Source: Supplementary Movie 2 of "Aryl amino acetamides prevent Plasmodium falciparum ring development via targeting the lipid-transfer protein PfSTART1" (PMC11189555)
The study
The authors study a series of small antimalarial compounds in the malaria parasite Plasmodium falciparum, grown in human red blood cells. They ask what the compounds bind and how they affect the parasite around the time it invades a red cell.

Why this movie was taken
It is the drug-treated half of a pair; Supplementary Movie 1 is the DMSO control. Purified schizonts were mixed with red cells in medium containing 60 nM W-991 (WEHI-991), a compound of the series, and filmed live in 3D by lattice light sheet microscopy. Cyan: merozoites, MitoTracker (the title card says Red CMXRos, the methods Deep Red FM). Magenta: Di-4-ANEPPDHQ, a dye applied to the red cell membrane; the paper says all membranes appear magenta, including the parasitophorous vacuole membrane (PVM) around a parasite inside a cell. The file opens with a title card and has text added by the authors. Volumes were taken every 15 s; a clock is printed, apparently h:mm:ss. Scale bar 2 µm.

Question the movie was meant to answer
With W-991 present, what do the merozoite and the membrane around it look like over time after entry into a red cell, and does their shape change?

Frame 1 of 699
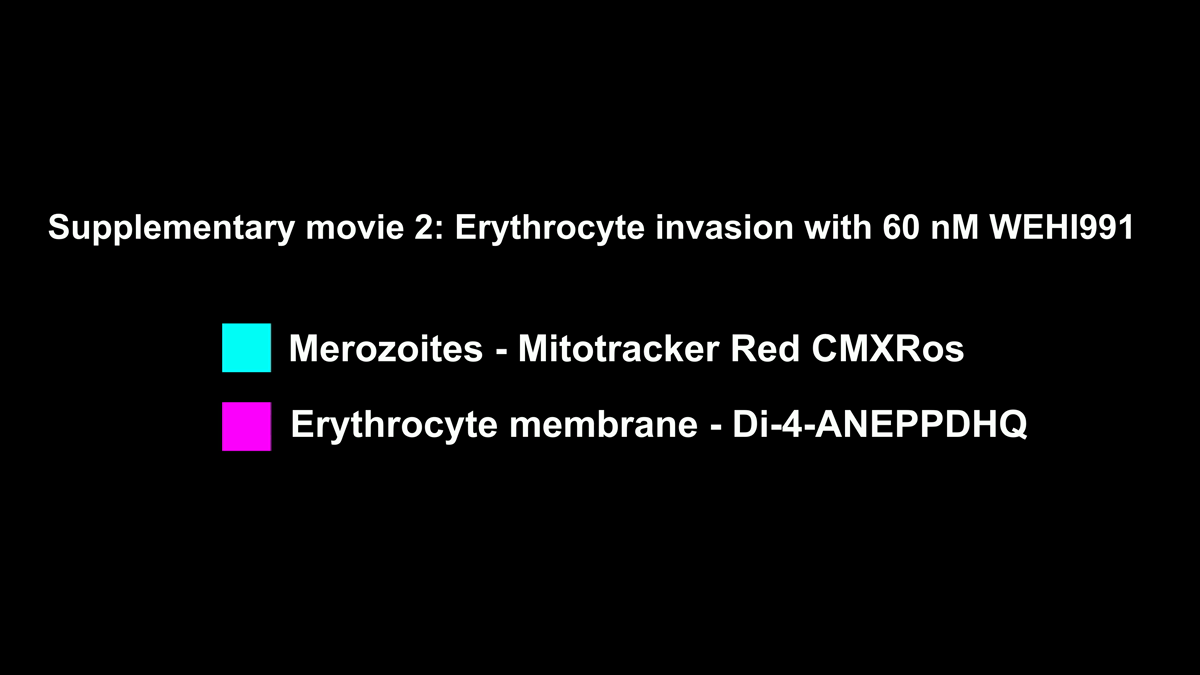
The system is a *Plasmodium falciparum* merozoite, a parasite about 1–2 µm long, and the human red cell it must enter to survive. Schizonts rupture and release merozoites. From other work, each one attaches, deforms the host membrane, turns its apical end toward it and discharges micronemes and rhoptries. It then builds a tight junction (AMA1 bound to the RON complex) and drives itself through with its actomyosin motor, usually in under a minute. The red cell membrane folds in around it and, with parasite lipids and proteins, becomes the parasitophorous vacuole membrane (PVM). The host often turns spiky for some minutes, and over the following minutes to an hour the rounded merozoite normally becomes a flexible, amoeboid ring, which requires its vacuole to remodel too.

Here the parasites meet red cells in 60 nM W-991. MitoTracker, drawn into energised mitochondria, marks the merozoite, and Di-4-ANEPPDHQ marks host membrane and PVM. Together they can separate a block at entry from one in the reshaping afterward, judged against the DMSO control.

No cell is visible yet: this frame is only the title card naming the drug and dyes, so it says nothing about whether any parasite has egressed, attached or entered.

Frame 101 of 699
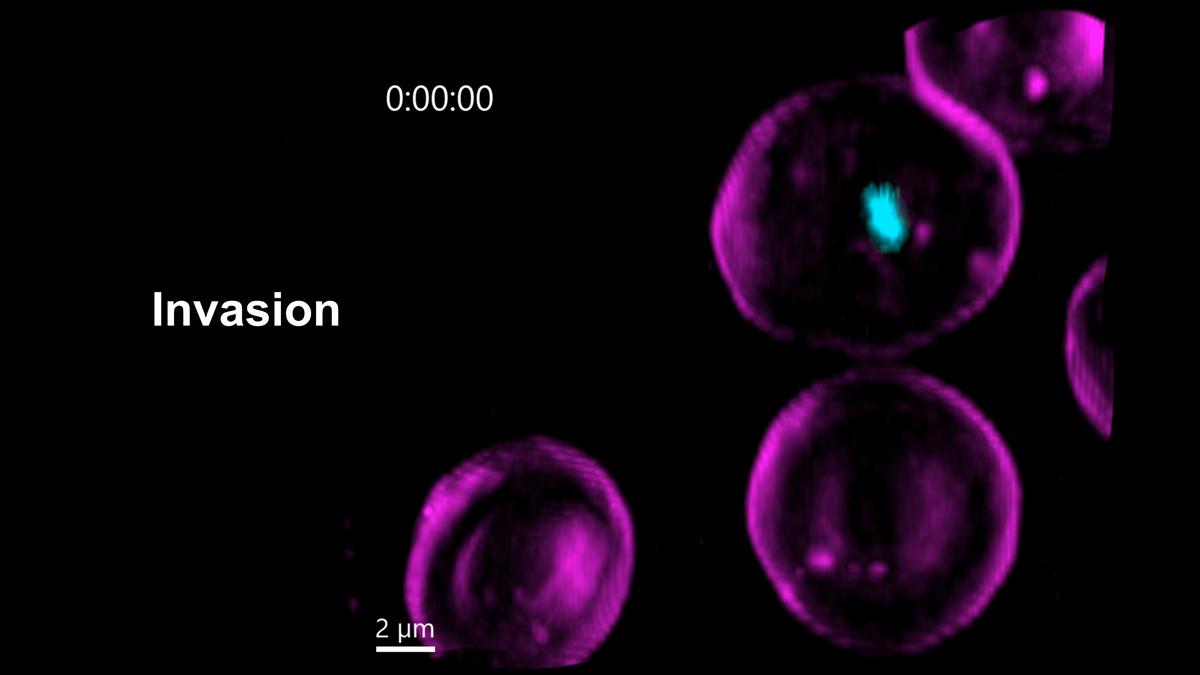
A single merozoite has reached a red cell and is at the point the authors label invasion, with the clock at 0:00:00. Its MitoTracker signal, about 1 by 2 µm, lies within the host's outline. It is compact and slightly elongated, and its brightness suggests the mitochondrion held a membrane potential when it took up the dye, so W-991 has not obviously prevented a merozoite from getting this far.

Di-4-ANEPPDHQ shows no clear ring of membrane around the parasite. The merozoite may still be on the upper or lower face of the cell, or entering along the viewing axis, with its vacuole unfinished or too faint to see; this view cannot separate these. The small membrane spot beside it is weak evidence of a forming vacuole, since neighbouring cells without parasite signal contain similar spots.

The host's outline is smooth, without spikes, and flattened only where another red cell presses on it. It provides the starting shape for judging any later response.

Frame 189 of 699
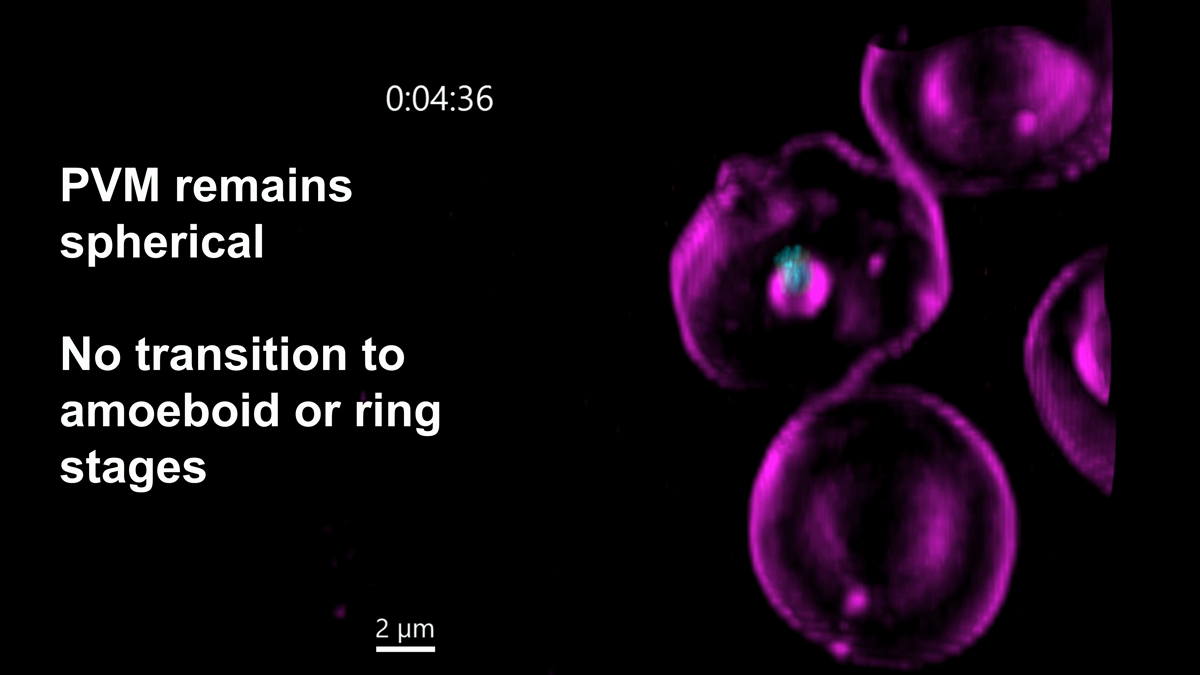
The merozoite gets in despite W-991. Di-4-ANEPPDHQ-stained membrane first cups its MitoTracker signal at 0:00:19, and between 0:00:31 and 0:00:50 becomes a bright compartment about 2 µm across that surrounds much of it, as expected if host membrane folds in to form the PVM. The dye cannot separate the PVM from the closely apposed parasite plasma membrane. The small spot beside the parasite stays separate throughout, so it was not the forming vacuole.

The host dimples from 0:01:03, carries a knobbly protrusion by 0:01:15, and is still distorted at 0:04:36. In other work echinocytosis begins on average 31–38 s after internalisation ends (PMC4344246), so the timing fits. The fully visible neighbour below stays smooth, so this is probably the host's response to invasion rather than a general effect of drug or light. Other work links such crenation to ion fluxes or rhoptry discharge.

The vacuole stays compact and nearly round, with no amoeboid extensions, but under five minutes is too early to call this arrest. MitoTracker holds near its starting level for about two and a half minutes, then falls below half by 0:04:36, apart from one brighter time point near 0:04:05. That could be bleaching, dye loss or falling mitochondrial potential.

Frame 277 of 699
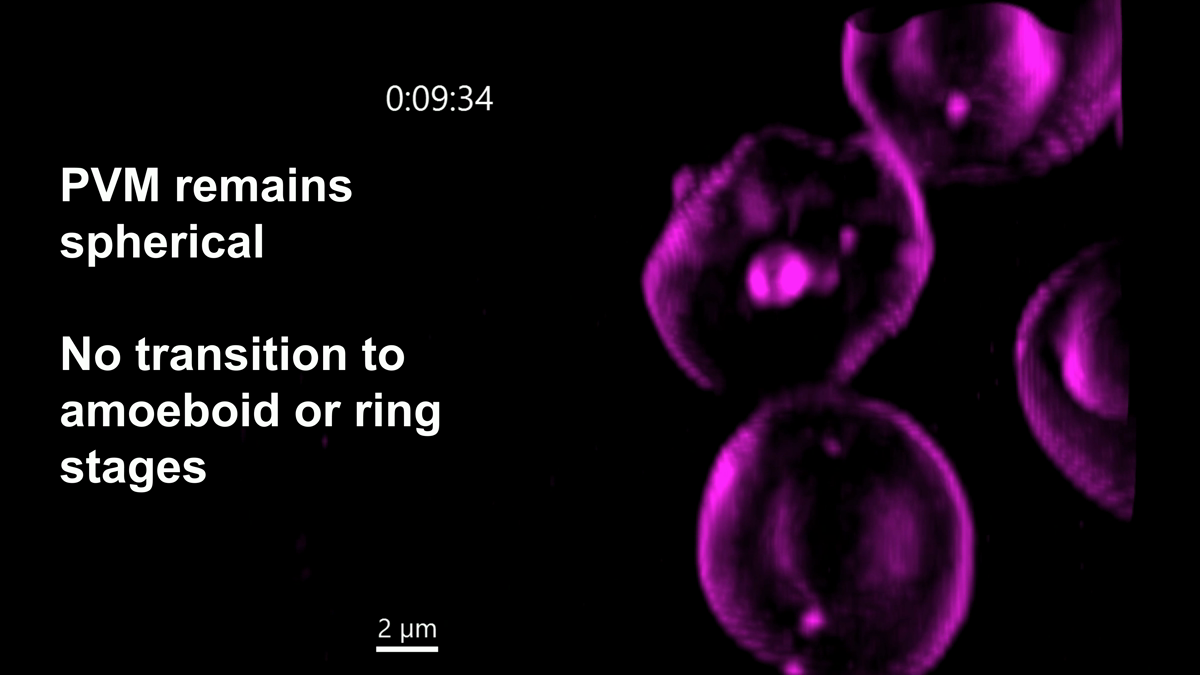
The parasite's vacuole holds its shape after entry. Between 0:04:36 and 0:09:34 the Di-4-ANEPPDHQ-stained compartment stays compact, about 2 µm across, and sends out no sustained arm. Its two bright lobes, clearer as MitoTracker fades, are probably opposite sides of one rounded membrane, not a division. A faint bulge appears beside it by 0:07:55 and is still there at 0:09:34. This could be a small outgrowth, but similar dim patches come and go in this host, so a host membrane fold is as likely.

The authors' label calls this a failure to become amoeboid. The images are consistent with that, but ten minutes is still early, and the DMSO control is needed to implicate W-991.

MitoTracker shrinks and is lost by 0:09:34. The compartment persists, so the parasite has probably not left, but its viability is unknown.

The host remains angular and knobbed, without clear recovery. The lower neighbour loses some roundness but grows no knobs.

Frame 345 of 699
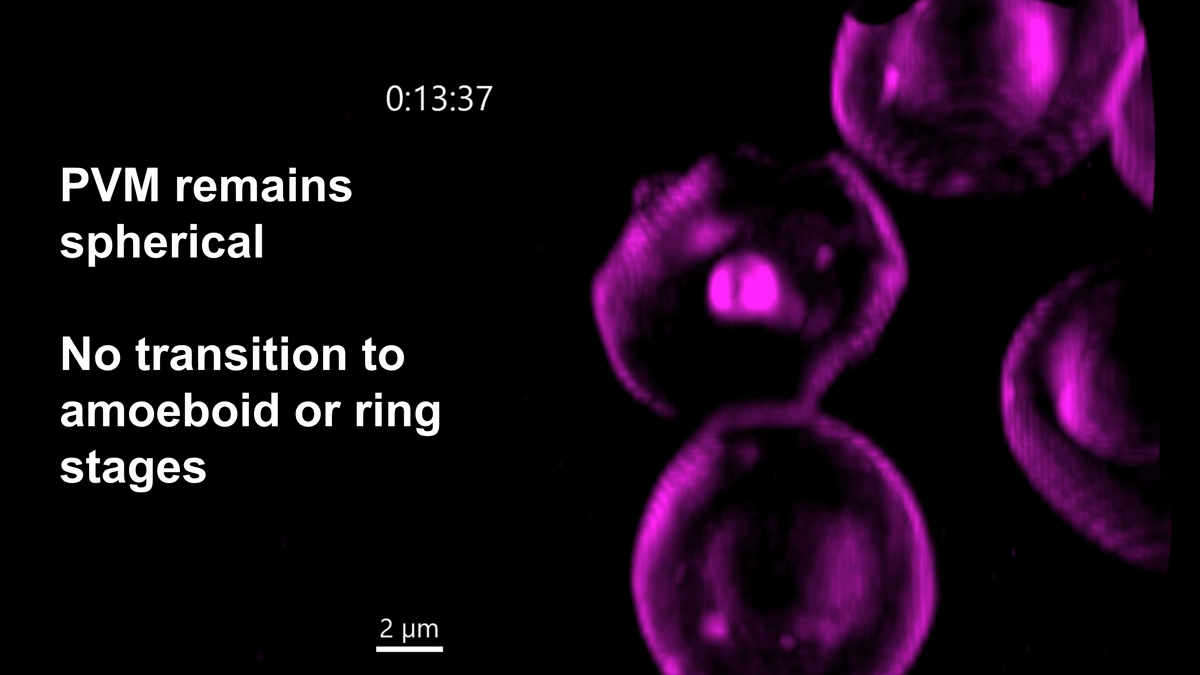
The vacuole stays compact through 0:13:37, so the parasite still shows no amoeboid reshaping, but its look changes once. Its Di-4-ANEPPDHQ-stained body is steady at about 2.2 by 1.3 µm until 0:12:51. By 0:13:06 the lobe beside the bulge looks larger and brighter, and the body is about 1.7 µm wide without becoming longer. Part of the host's rim fades at the same time point, and the neighbours do not brighten. A single step shared by vacuole and host is better explained by both tipping, or by a new level through them, than by parasite growth.

The dim bulge at the vacuole's side is steadier than I allowed earlier: it stays attached as the host shifts, swinging around the vacuole's edge, which makes membrane joined to the vacuole more likely than a chance host fold. It could be a small PVM extension or leftover membrane from entry. At about 1 µm it does not lengthen into an arm.

A parasite that cannot drive remodelling, one that has died, or a vacuole that resists deformation could all look like this. MitoTracker remains undetectable and cannot decide between them.

The host stays angular, so its distortion has outlasted entry by more than ten minutes. The lower neighbour stays smooth and rounded, which still argues for a local response to invasion.

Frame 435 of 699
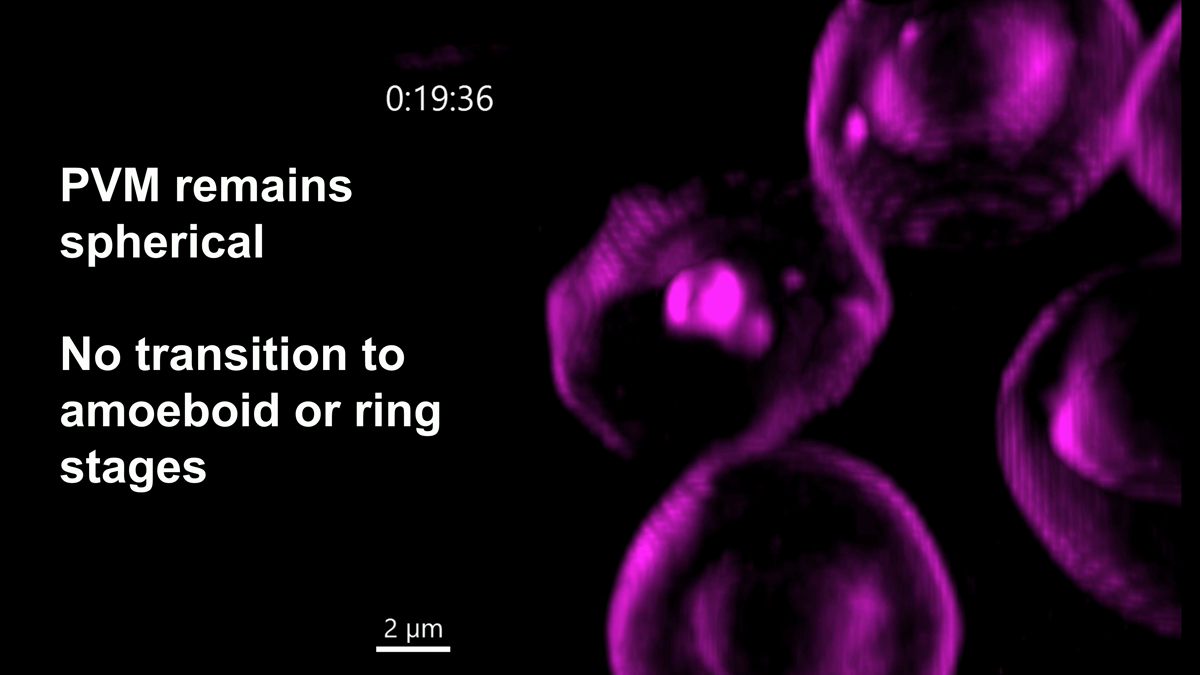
The vacuole keeps its compact main body, still about 2 µm across, but its outline is becoming less simply spherical than the authors' label suggests. The bulge at its side becomes a better-defined third lobe, already brighter by 0:15:50. It then rises and falls, dimming at 0:18:02 and 0:18:34 before reaching its brightest at 0:19:36. It stays joined to, or pressed against, the vacuole throughout, but gains Di-4-ANEPPDHQ signal without clearly reaching farther. This looks more like membrane gathering or turning in and out of view than an extending amoeboid arm. A separate dim patch lay nearby at 0:15:34 and 0:16:29 and is gone by 0:17:31; it may have joined the lobe, but a passing host fold is equally possible.

Perhaps the PVM can still bud or rearrange locally while the parasite as a whole fails to spread. Without MitoTracker signal, parasite-driven movement cannot be told from passive membrane change.

The host remains angular and rough-edged, though the upper neighbour now presses on its rim and accounts for some of that shape.

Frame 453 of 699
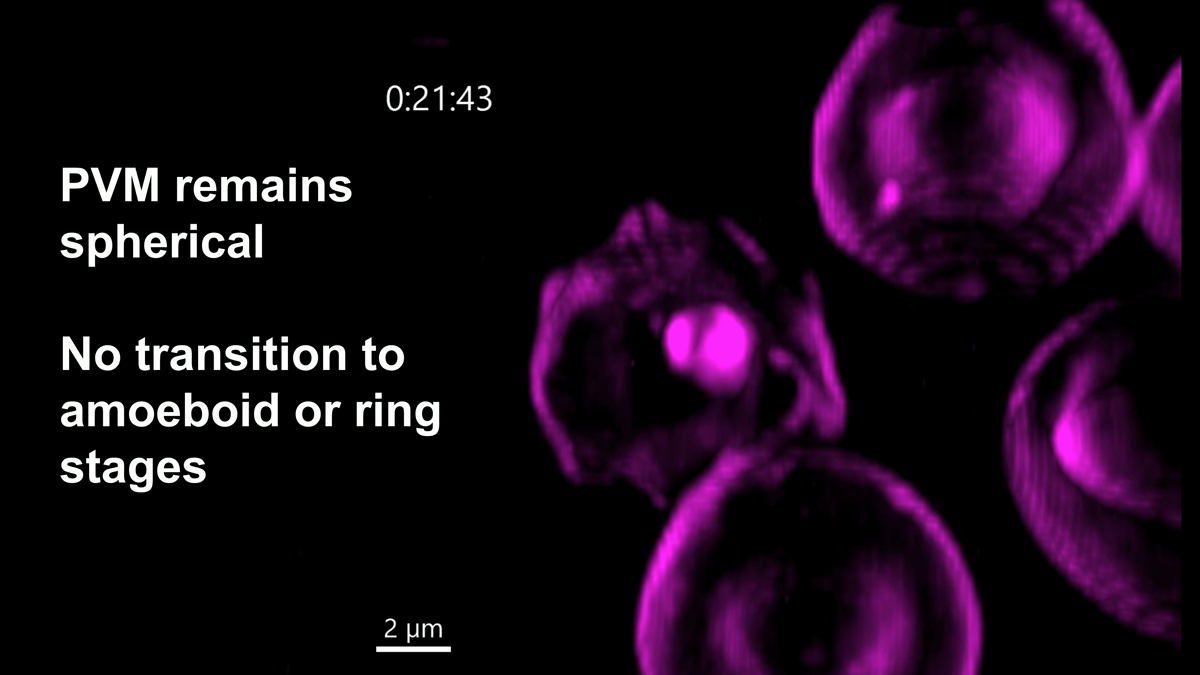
The host red cell comes away from its upper neighbour and stays crumpled, so its distortion belongs to the cell itself and is not mainly imposed by contact. Their shared border holds through 0:20:46, begins to part by 0:21:15 and is gone by 0:21:43. The neighbour then shows a smooth, rounded edge, while the invaded cell has points and an inward fold. This favours a lasting change in its membrane skeleton, volume or ion balance after invasion, though the movie cannot say which. The apparent gaps in its rim are probably folds or poorly captured membrane rather than rupture.

The vacuole becomes more compact: its third lobe broadens and dims from 0:20:04, then merges into the main body by 0:21:43. The earlier lobe was therefore transient, either membrane settling back or the vacuole rotating, which weakens my suggestion of local PVM budding. The small separate spot is no longer distinct; it may now be the tip of the inward host fold. No amoeboid arm forms.

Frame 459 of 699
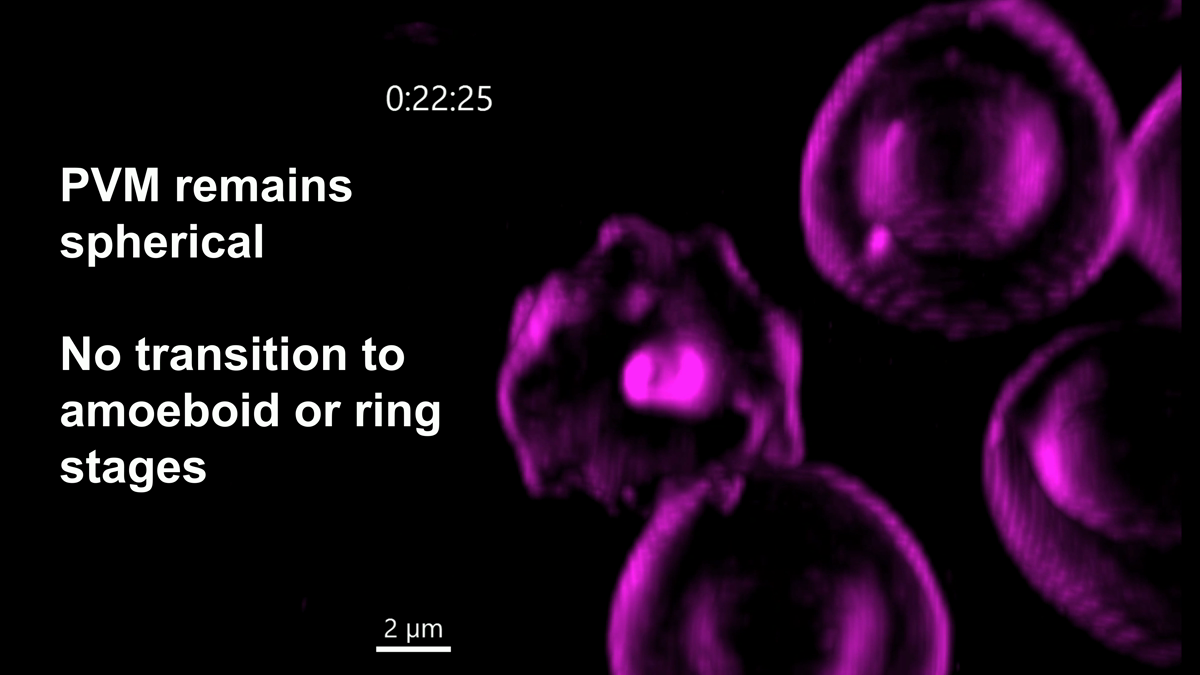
The host red cell becomes more knobbed while its vacuole stays compact. Over these 42 seconds its rim goes from a few angular folds to several blunt points and a ragged lower edge, where small tags of membrane meet or overlap the smooth lower neighbour. This resembles echinocytosis, in which altered ion balance or outer-leaflet expansion throws a red cell's membrane into spikes, but cell rotation could also bring existing points into view. More than 22 minutes after entry, there is no sign of recovery.

The vacuole's two Di-4-ANEPPDHQ-stained lobes become more even and join along one side into a U, which supports opposite walls of one compartment rather than division. It measures roughly 2 by 2.4 µm, with no arm, so turning explains the change better than amoeboid movement. The dim patch now lying apart from it is probably a host fold or spike seen end-on. The inward fold persists, with its bright tip no longer distinct.

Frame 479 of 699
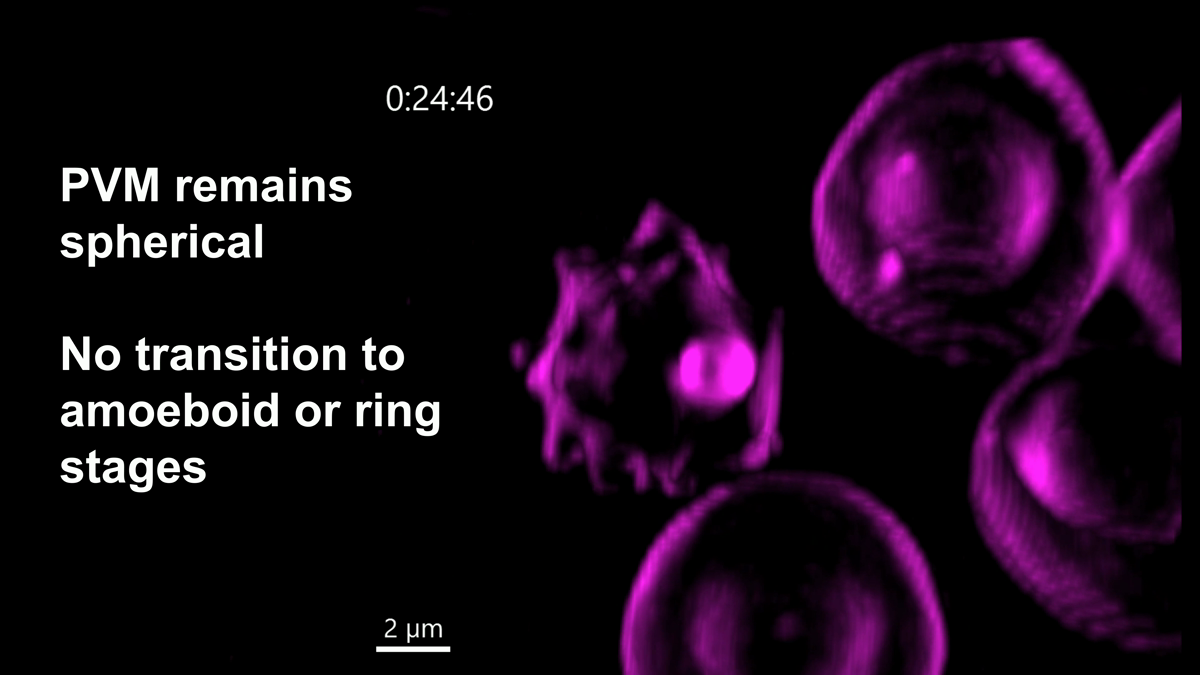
The host red cell now moves clearly into echinocytosis. Its blunt knobs give way, mostly from 0:23:36, to many narrow, pointed spicules around much of the rim. Such a wide spread makes rotation alone a weaker explanation than I allowed. The cell body between the spikes also looks narrower, which fits water loss and shrinkage, although a different level through the cell could do the same. Outer-leaflet expansion or altered ion balance remain possible causes. Its ragged lower edge separates from the smooth lower neighbour by 0:24:32, so the spikes are not sustained by that contact.

The vacuole briefly looks longer and flatter, about 2.7 by 1.5 µm at 0:24:04, then is back to about 2.3 by 1.8 µm at 0:24:32, its two Di-4-ANEPPDHQ-stained walls closing around a narrow dim centre. It may have been squeezed or turned as the host crumpled. The quick return without an arm fits a passive, compact compartment rather than amoeboid movement. It shifts within the host and ends beside the rim, so the crumpling, turning host probably carries it. The inward fold seen earlier is no longer distinct, and a straight strip of host membrane now lies beside the vacuole.

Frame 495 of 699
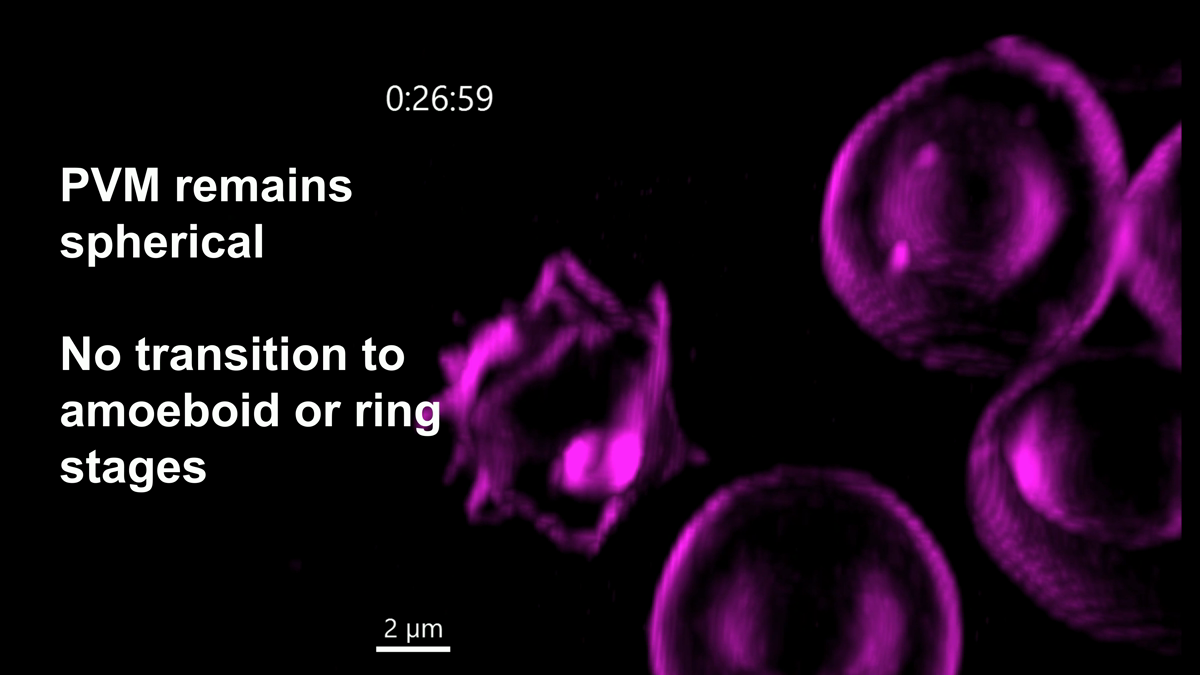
The crenated host red cell turns and drifts away from its lower neighbour, carrying the vacuole with it. Both hold nearly still until 0:25:57. By 0:26:37 the cell has moved and the vacuole lies lower along its rim, touching the strip of membrane that had stood apart. That strip now runs into the rim, so it was probably part of a folded host surface. The many fine spicules along the lower edge give way to fewer, broader corners and a more continuous outline. Because this coincides with the turn, a new view of the cell explains it better than recovery, and the cell remains angular and crumpled.

The vacuole looks less round, about 2.5 by 1.7 µm, with its two Di-4-ANEPPDHQ-stained walls farther apart but still joined along one side. Rotation or pressure from the host could cause this. It extends no arm, so after 27 minutes there is still no visible amoeboid or ring transition, although "spherical" is only approximate.

